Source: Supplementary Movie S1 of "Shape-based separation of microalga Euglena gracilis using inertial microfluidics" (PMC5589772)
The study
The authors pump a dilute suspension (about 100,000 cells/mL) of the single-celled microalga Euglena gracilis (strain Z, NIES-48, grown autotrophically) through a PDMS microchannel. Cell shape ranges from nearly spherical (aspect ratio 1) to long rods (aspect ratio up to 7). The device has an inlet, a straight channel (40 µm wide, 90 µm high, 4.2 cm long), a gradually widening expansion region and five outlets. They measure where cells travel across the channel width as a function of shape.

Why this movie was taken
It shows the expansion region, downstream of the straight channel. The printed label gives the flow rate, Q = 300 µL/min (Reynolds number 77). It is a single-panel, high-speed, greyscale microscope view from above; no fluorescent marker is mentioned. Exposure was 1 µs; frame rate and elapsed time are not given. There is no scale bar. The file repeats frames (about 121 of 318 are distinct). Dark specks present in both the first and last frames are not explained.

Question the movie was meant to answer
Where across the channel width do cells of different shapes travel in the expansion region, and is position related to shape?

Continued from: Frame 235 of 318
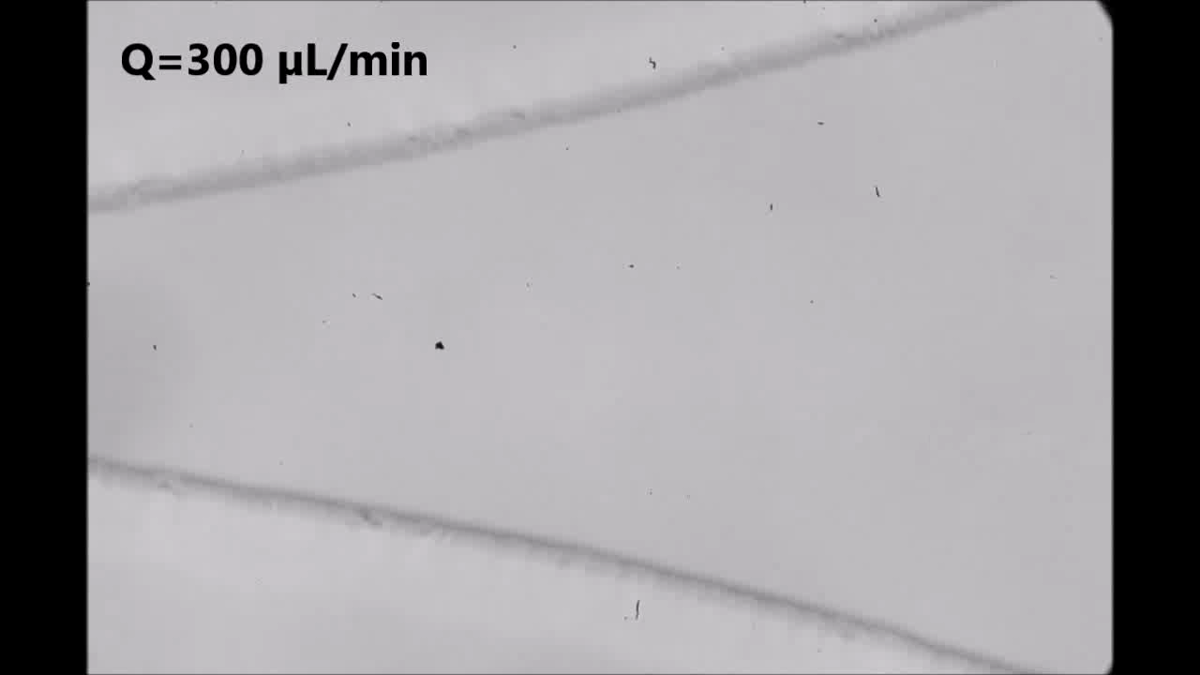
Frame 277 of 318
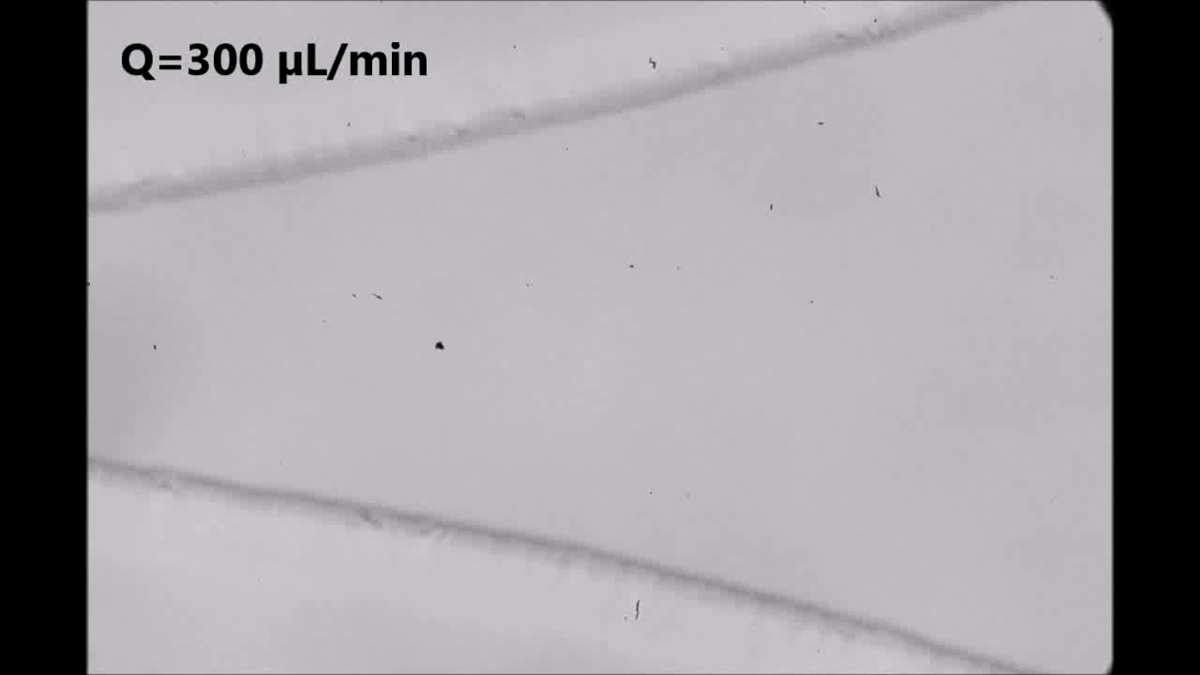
An intermediate lane has now appeared. After the empty interval, a ninth Euglena, about five times as long as wide, crosses between the inner rods and the outer, mostly stouter cells. It lies about 23% of the half-width off the midline, then roughly 21% near the exit. The small decrease probably reflects the core spreading less than the walls. Its middling elongation fits a graded link between shape and lane. However, the earlier spindle had a similar aspect ratio and ran at about 37–45%, so aspect ratio alone does not set position; absolute size, rotation history or incomplete focusing upstream could also matter.

The cell turns only about 9° over roughly eight body lengths, its blunt leading end swinging toward the nearer wall. Shear and spreading flow both act in this sense, so neither can be singled out. Length and taper hold within error, and a pale patch keeps its place in the leading half, so the pellicle shows no measurable yielding. The stream is empty again.

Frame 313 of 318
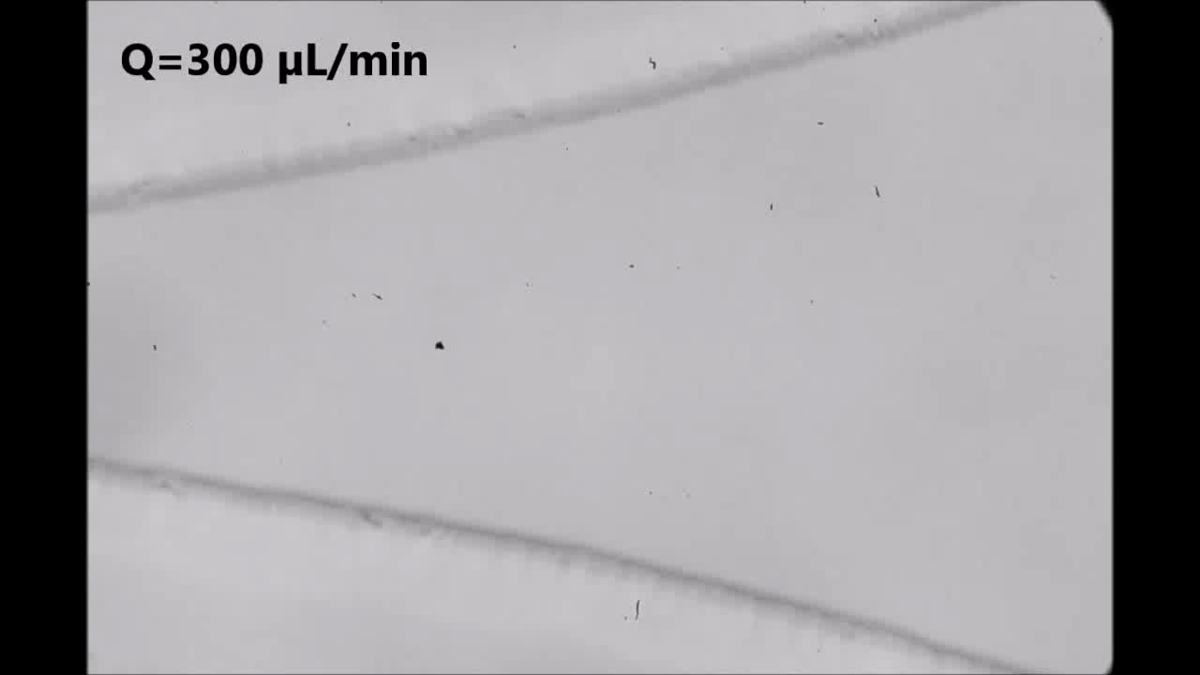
A tenth Euglena, nearly circular along its whole path, is carried through an outer lane after the empty interval, strengthening the link between compact shape and distance from the midline. It lies about 50% of the half-width out when first seen and about 40% farther downstream, so it too spreads less than the walls. All three round cells have run wide, falling from 41–50% on entry to 32–40% near the exit, while the three slender rods stayed within roughly 19%. That fits a short rotational reach letting a cell settle nearer the wall, but the outer spindle remains an exception and ten cells are a small sample.

Its advances shrink by more than half, in step with the widening channel, as expected for a passenger. The outline stays circular within error, so the pellicle shows no measurable reshaping. The cell spins as it travels: faint internal texture turns by roughly 250°, in the sense expected from faster midline-side fluid, and more slowly as the flow slows. This closely repeats the second near-sphere's turn in a similar lane. A rod aligned with the line of sight could also look like a spinning circle, but this cell is nearly twice as broad as any rod here. The stream is empty again.

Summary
Euglena crosses the expansion as a passive cell. Its flagellum cannot compete with flow thousands of times faster than swimming, so its lane is probably set upstream, where lift away from the midline balances wall repulsion. Ten cells passed in sparse succession; elapsed time is unknown, so I give frame numbers.

Three slender rods stayed near the midline (11–17, 85–127, 181–195). Three round cells ran wide (by 49, 169 and 313), as did a spindle (85–87), a wedge (by 127) and a club (by 235). A moderately elongated cell took an intermediate lane (by 277). Outer lanes appeared on both sides, as paired lift equilibria predict.

As the walls diverged, advances shrank, and nearly all off-centre cells spread less than the walls, including the second rod, which eased from 19% to 13–14% of the half-width. Spreading flow probably turned the third rod crosswise, from about 10° (181) to 28° (193). Off-centre shear probably tumbled the club through about 150° and spun two round cells through about 245–250°. No cell visibly reshaped; the first round cell's outline lengthened only as a tip probably rotated into view.

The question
This movie answers the question partly. Position is related to shape: three slender rods travelled within about 19% of the half-width, the longest within 5% (frames 11–17, 85–127, 181–195), whereas three round cells ran at 41–50% on entry and 32–40% near the exit (49, 169, 313). The wedge and club, about three times as long as wide, also ran wide at 31–36% (127, 235), and one cell five times as long as wide ran at 21–23% (277).

The spindle, with a similar aspect ratio, ran at 37–45% (85–87), so aspect ratio alone does not set the lane. Other work finds that a particle's longest dimension sets its focusing position (PMC8000912), which the spindle also does not fit here. Ten cells cannot separate elongation from length or girth, and the upstream focusing is not shown. The paper's two outlet movies agree with the trend: round and short oval cells leave by the outermost outlet, cells four to five times as long as wide by the next, and mostly five to seven times by the central one.

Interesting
First, the third rod turned from about 13° to 28° (183–193), well short of the roughly 44° that wall divergence predicts for a passive rod. Inertial lag or weaker local stretching could explain it. I am confident of the shortfall and unsure of its cause. Fixed cells, flow tracers and a simultaneous side view would test this.

Second, two round cells (by 169 and 313) turned about two-thirds of a turn in the sense of faster midline-side fluid, slowing as the channel widened, while the first two rods turned slightly against that sense. Shear probably governs rotation in outer lanes, and stretching governs it for rods nearer the midline. I am confident of the turns, moderately so of the cause. Round and rod-shaped beads placed in each lane would test it.

Third, tapered and elongated cells kept their outlines while turning or tumbling (85–277). The pellicle and its microtubules may resist this load, but the transit may simply be too brief for visible yielding. I am confident of the observation, not the cause. Comparing untreated cells with cells whose pellicle microtubules are disrupted, at several flow rates, would test it.

